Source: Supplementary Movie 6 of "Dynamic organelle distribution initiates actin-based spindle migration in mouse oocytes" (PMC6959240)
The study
The authors ask how formin-2 (FMN2), a protein that nucleates actin filaments, acts on the meiosis-I spindle in mouse oocytes. They express FMN2 fragments or deletion constructs by mRNA injection and film living oocytes by confocal microscopy.

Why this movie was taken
It belongs to a rescue test in oocytes from Fmn2-/- mice, in which FMN2 versions lacking one N-terminal region are put back. The text cites Movies 6 and 7 together for Fmn2-/- oocytes injected with FMN2 lacking amino acids 275-734 (FMN2 ΔSLD). The movie has no caption of its own, so it is not certain that this oocyte received that construct; one of the pair could be a related condition. Single panel: transmitted light in grey, chromosomes in magenta (the chromosome label is not stated). The printed clock runs from 00:00 to 03:00, read as hours:minutes, with 37 frames about 5 min apart. No scale bar.

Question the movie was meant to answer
Where are the chromosomes in this oocyte over time, and does their position change?

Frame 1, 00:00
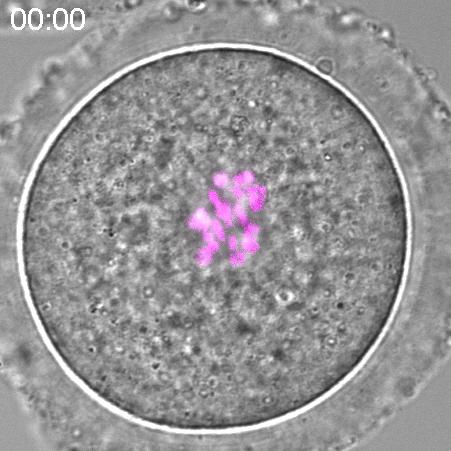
A fully grown mouse oocyte fills its zona pellucida, the thick glycoprotein coat around it, and is in meiosis I. After the nuclear envelope breaks down, microtubules build a spindle around the paired homologous chromosomes (bivalents) near the cell's middle. In normal oocytes the spindle then moves to the cortex over a few hours, so that division expels a small polar body and the egg keeps most of its cytoplasm. This migration needs actin filaments nucleated by FMN2, probably acting both around the spindle and through the cytoplasmic network; in other work, spindles in Fmn2-/- oocytes stay central. The rescue asks whether FMN2 lacking an N-terminal region can restore the movement, although this oocyte's construct is not certain.

Here the chromosomes are condensed into separate clumps with no nuclear outline around them, so the envelope has probably already broken down. They form a loose, elongated group rather than a tight plate, which fits prometaphase with alignment unfinished. The group sits near the centre, only slightly offset, with a wide stretch of granular cytoplasm between it and the cortex on every side. No polar body is visible. The spindle and actin are unlabelled, so chromosome position must stand in for spindle position.

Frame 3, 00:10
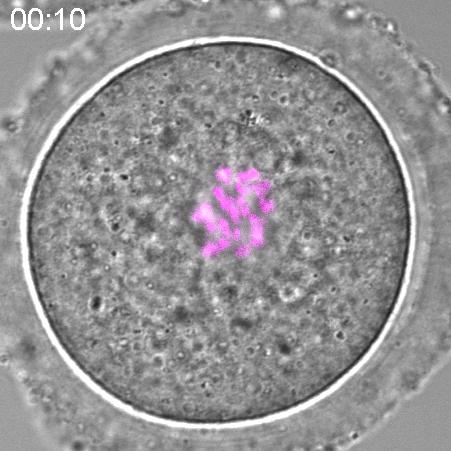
The bivalents hold their place in the oocyte over these ten minutes. The whole cell drifts slightly in the field and the chromosomes drift with it, so their distance to the cortex hardly changes and there is no migration yet. Within the group, individual bivalents tilt and shift by small amounts, but most keep the same neighbours and no plate forms. They are probably being held and nudged by spindle microtubules whose attachments are still being made and corrected, which is slow in mouse meiosis I.

The cytoplasm is less still: granules and vesicles change their pattern from one time point to the next, while the chromosome group stays put. Some of this could be a small change of focus, but if organelles are moving, their motion is not carrying the chromosomes in any one direction. Ten minutes is short against a migration that normally takes hours, so this says nothing yet about rescue.

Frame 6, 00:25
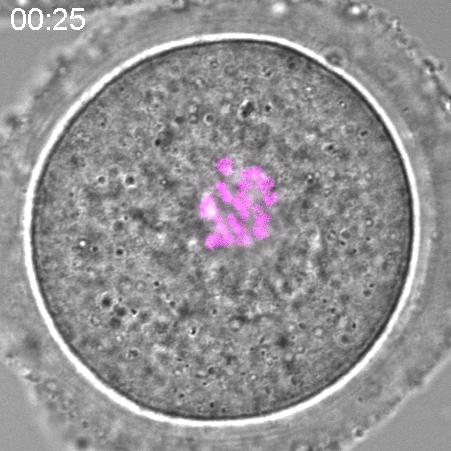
The bivalents are still being sorted in prometaphase, and the group has at most begun a very slow drift. Measured against the oocyte's own outline, it sits slightly further toward the cortex it was already nearer, by about one percent of the cell's diameter. Part of that comes from bivalents rearranging within the group, so I would not call it migration yet.

The rearrangement is clearer. One bivalent at the end nearest that cortex gradually separates from its neighbour, while those at the opposite end close up and a long one there soon looks shorter and rounder, probably by tilting. Elongated bivalents in the middle keep roughly the same slant. Such independent movements suggest that spindle microtubules are pulling on each bivalent separately as attachments form and are corrected, though rotation of the unlabelled spindle could contribute. No plate has formed.

Granules keep changing their pattern with no obvious common direction, so bulk flow does not appear to be carrying the chromosomes.

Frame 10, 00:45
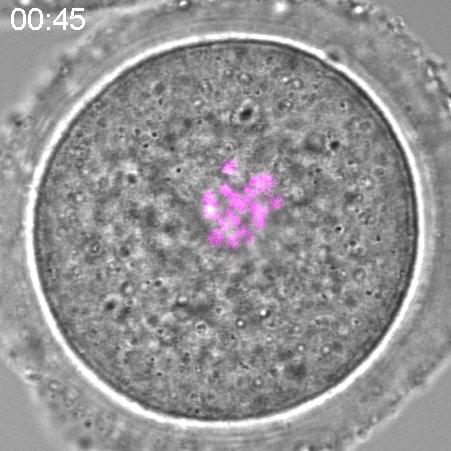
The bivalents keep reorganising without being carried toward the cortex. Relative to the oocyte's outline, the group's centre has hardly moved in twenty minutes, so the slight drift I suggested at 00:25 has not continued and was probably mostly rearrangement.

Within the group, a bivalent on one flank separates from its neighbours by 00:30 and remains at the edge, while the one nearest the closer cortex stays apart throughout. The middle bivalents keep their parallel slant until about 00:35, then become more compact and lose that shared orientation. Bivalents stretched between opposite poles should lie roughly parallel to the spindle axis, so this loss could mean that attachments are being released and remade, or that bivalents or the whole spindle are tilting out of the focal plane. The outlying bivalents are probably not yet stably aligned, and no plate has formed.

Forces acting on single bivalents can shuffle them without moving the whole spindle. Forty-five minutes without clear migration is still too short to judge rescue.

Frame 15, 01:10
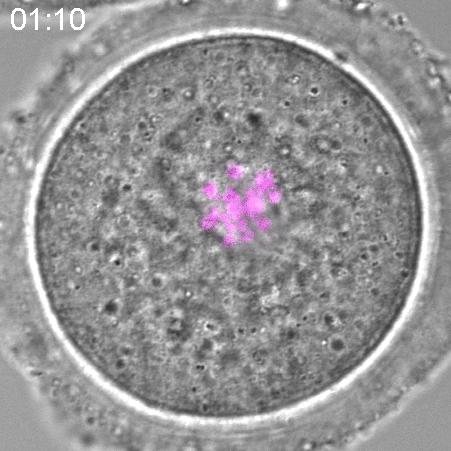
The spindle, judged from its chromosomes, is still not migrating. Relative to the oocyte's outline, the group keeps the same small offset from the centre, about six to seven percent of the cell's diameter, with no net approach to the nearer cortex over these 25 minutes. Whatever forces act on it are weak, balanced or not yet engaged, and 70 minutes is still early for judging rescue.

Inside the group, the bivalents keep changing neighbours. An elongated pair on one flank gradually comes apart, a bivalent on the opposite flank separates by about 00:55, and the outlier nearest the closer cortex moves slightly back toward the others. By 01:10 a dense core is surrounded by compact, rounded clumps. The chromosome signal sinks to about half its 00:25 strength by 01:00 and partly returns by 01:10, while the granules briefly blur too, probably a passing optical or focus change; the separated clumps remain afterwards, so the rearrangement is not just that dimming. Continuing attachment and correction by microtubules could produce it. Alternatively, the spindle may have tilted so that we look partly along its axis, making stretched bivalents appear round. That qualifies my earlier statements that no plate had formed: none is visible edge-on, but a face-on plate could look like this.

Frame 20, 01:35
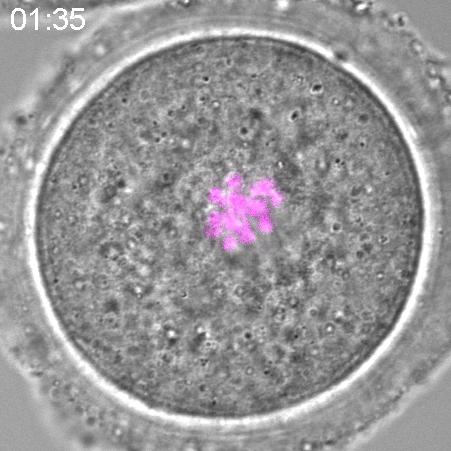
The bivalents now mostly hold their arrangement instead of exchanging neighbours, while the spindle, as far as its chromosomes report it, still does not migrate. For 25 minutes the same compact clumps surround the same dense core. The outlying bivalent, which is no longer the one closest to the cortex, stays apart until about 01:30, then lies closer to the core by 01:35, and the gaps between several others narrow. Microtubules are probably holding the bivalents in more stable positions and drawing the outliers inward. The lasting rosette fits a spindle seen partly end-on, with the bivalents gathered around its equator, but bivalents crowded in an immature spindle could look much the same, so alignment remains uncertain. A granule-poor border lies beside the chromosomes, roughly opposite the outlier. It has been the least granular side of the group in most time points since the start and is smoothest at 01:20 to 01:25; it could be spindle, whose microtubules exclude large organelles.

Relative to the oocyte's outline, the group shifts by only about one percent of the cell's diameter, back toward the centre and mostly between 01:20 and 01:30; part of that is the outlier moving in. Granules keep rearranging around it, so motion in the cytoplasm still produces no net transport to the cortex. Movement along the viewing axis would be missed here.

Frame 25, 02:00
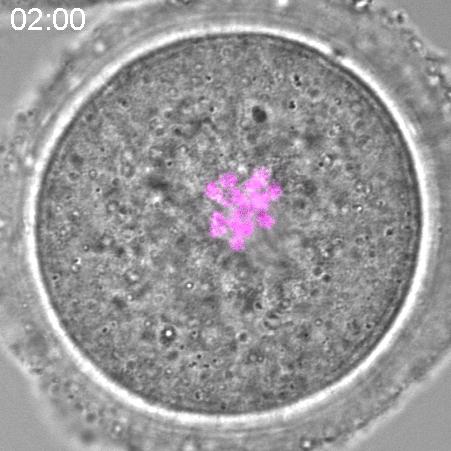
The spindle still shows no migration after two hours. Relative to the oocyte's outline, the chromosome group keeps its small offset from the centre, moving less than one percent of the cell's diameter, while granules around it continue to rearrange. Persistent central positioning would fit poor rescue, but a late start remains possible.

The rosette persists, though it loosens on one side. A gap separating two groups of bivalents on the flank facing away from the nearer cortex is present by 01:40 and deeper by 01:55 to 02:00, while the core stays together. Microtubules are probably still adjusting individual attachments, so the inward gathering I described at 01:35 has not continued.

The granule-poor border, on the side opposite that gap, stays smooth and from about 01:45, most clearly at 02:00, shows faint streaks running away from the chromosomes. The streaks strengthen the possibility that it is part of the spindle, whose microtubules exclude large organelles. If so, the spindle lies at least partly in the focal plane, which weakens a fully end-on reading, although a focus change could also have revealed the streaks.

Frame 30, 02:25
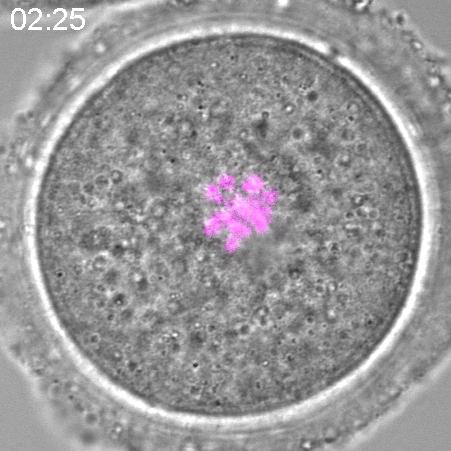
The spindle still leaves its chromosomes near the oocyte's middle. Over these 25 minutes the group shifts only about one percent of the cell's diameter, slightly back toward the centre, and part of that comes from the bivalents nearest the closer cortex moving inward. Granules keep rearranging around it without carrying it outward.

The bivalents are still being repositioned individually. One that stood apart on the flank beside the smoother zone merges with the core by about 02:10, while a gap opens among those at the opposite edge and remains. By 02:25, elongated bivalents in the core lie roughly parallel, pointing toward the smooth zone. If that zone is spindle, they are probably being stretched along its axis as attachments to both poles form, but this order is clear only at 02:25.

The zone stays beside the chromosomes through changes in the surrounding granules, and is sometimes streaked, which strengthens the spindle reading. That makes a fully end-on view less likely, and no tight plate has formed.

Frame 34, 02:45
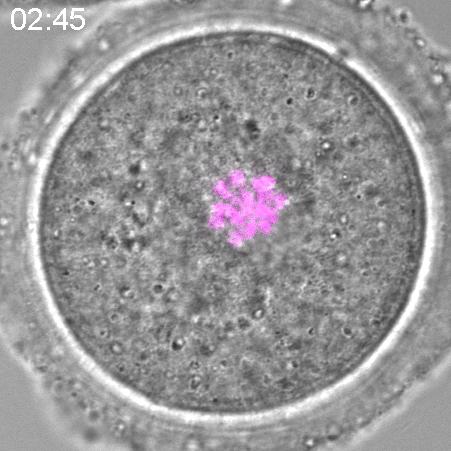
The spindle still keeps its chromosomes near the oocyte's middle at 02:45. Relative to the oocyte's outline, the group moves slightly back toward the centre until 02:35 and then a little toward the nearer cortex, a net outward shift of under one percent of the cell's diameter. One bivalent on that side stands further out from about 02:35, but most of the rosette moves together. Shifts this small have reversed before, so this is not yet sustained migration.

The bivalents return to a rounder rosette of compact clumps around a dense core. The parallel order I described at 02:25 is faint at 02:30 and gone by 02:35, so it does not show lasting alignment along a spindle axis. Attachments may still be changing, or the spindle may be tilting, which would make stretched bivalents look round.

The smooth zone remains less granular than the other sides of the group throughout, although its streaks are hard to follow at 02:45. Spindle tilt or a focus change could explain the fading streaks, so the spindle's orientation remains unresolved. The homologues show no sign of separating.

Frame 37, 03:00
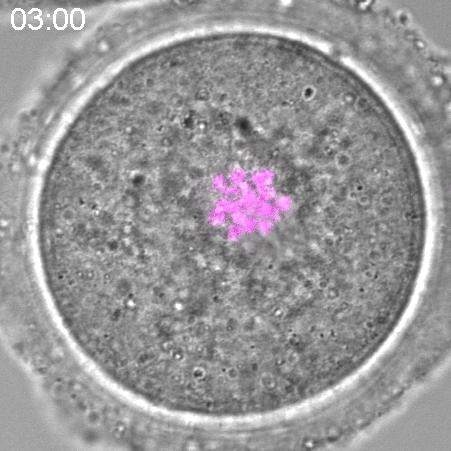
The spindle ends the three hours with its chromosomes still near the oocyte's middle, but the whole rosette has been edging toward the nearer cortex. Relative to the oocyte's outline, it moves outward by a little over one percent of the cell's diameter in these 15 minutes, and by about two percent since 02:35, the longest steady outward run so far; between 02:55 and 03:00 it stops. This only restores the offset it had near the beginning. Cytoplasm about a third of the cell's diameter deep still separates the nearest bivalents from the cortex, and no polar body forms.

The bivalents keep adjusting individually. One on the flank becomes rounder and more separate by 02:55, while the rosette and its core persist, with no edge-on plate or homologue separation. The smooth zone stays beside the chromosomes, and its streaks are clearer again from 02:55, so their fading at 02:45 was probably focus or tilt rather than spindle loss.

Microtubules are thus probably moving single bivalents while transport of the spindle remains weak or unsustained. This fits a failure to restore FMN2-driven migration. The last outward run could be a fluctuation or a slow, late start, and one oocyte with an uncertain construct and unknown time since envelope breakdown cannot decide between them.

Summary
In a normal mouse oocyte, microtubules build the meiosis-I spindle near the centre, and FMN2-nucleated actin then helps bring it to the cortex so that division expels only a small polar body. Here assembly and transport look uncoupled: bivalents keep being rearranged, but the group makes no net journey. At 00:00 they form a loose, elongated group with no nuclear outline, as in prometaphase. Individual bivalents tilt, separate and rejoin until about 01:10, when a rounder rosette surrounds a dense core; a passing dimming around 01:00 is probably optical. The rosette largely holds from 01:10 to 01:35, then loosens and is adjusted again. Parallel order at 02:25 is lost by 02:35. One border of the chromosomes is poorer in granules in nearly every time point from the start, and carries faint streaks at times from about 01:45; it is probably spindle that excludes organelles. Microtubules probably drive the local movements. Granules rearrange throughout without a common direction. By 03:00 there is no clear edge-on plate, homologue separation or polar body.

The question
The chromosomes stay near the oocyte's middle for three hours, slightly off-centre. Relative to the oocyte's outline, their offset varies between roughly 5 and 7 percent of its diameter: slightly larger by 00:25, smaller by 01:35 and 02:25, and back to about 7 at 03:00 after a steady two-percent outward shift between 02:35 and 02:55. In Supplementary Movies 4 and 5 of this study, also three hours long, the chromosomes go from about 4 or 5 percent to more than 20, so migration is easily seen on this time scale; in Movie 7 they stay near 6 to 7 percent, as here. The movie clearly answers where the chromosomes are in the imaged plane (compare 00:00, 01:35 and 03:00); movement along the viewing axis could be missed. It only partly addresses rescue. Central retention fits failed migration, but the construct here, the conditions of the comparison movies and the time since envelope breakdown are uncertain, and the last outward shift could be a late start.

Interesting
First, granules keep rearranging while the chromosomes stay central. The surrounding coat looks almost unchanged from one time point to the next, so most of this is real organelle motion, but its cause is unknown. In normal oocytes in meiosis I, an actin-dependent process that centres large objects coexists with the one that moves the spindle outward (PMC7054987). The spindle here may therefore lack an outward force, or be held by centring activity. Tracking labelled vesicles in Fmn2-/- oocytes with and without full-length or mutant FMN2, then adding an actin inhibitor, would test this.

Second, bivalents become a rounder rosette without a clear plate. Alignment may be slow, perhaps because attachments are unstable, or a plate may be tilted. The shape change is clear; its meaning is not. Three-dimensional imaging of kinetochores and microtubules, timed from envelope breakdown and compared with wild type, would separate these.

Third, the smooth zone lies mainly on one side of the chromosomes. It could be one half of a tilted spindle or an asymmetric organelle-poor region. I am moderately confident that it includes spindle, less so about asymmetry. Imaging tubulin, spindle poles and organelles through the full volume would decide.

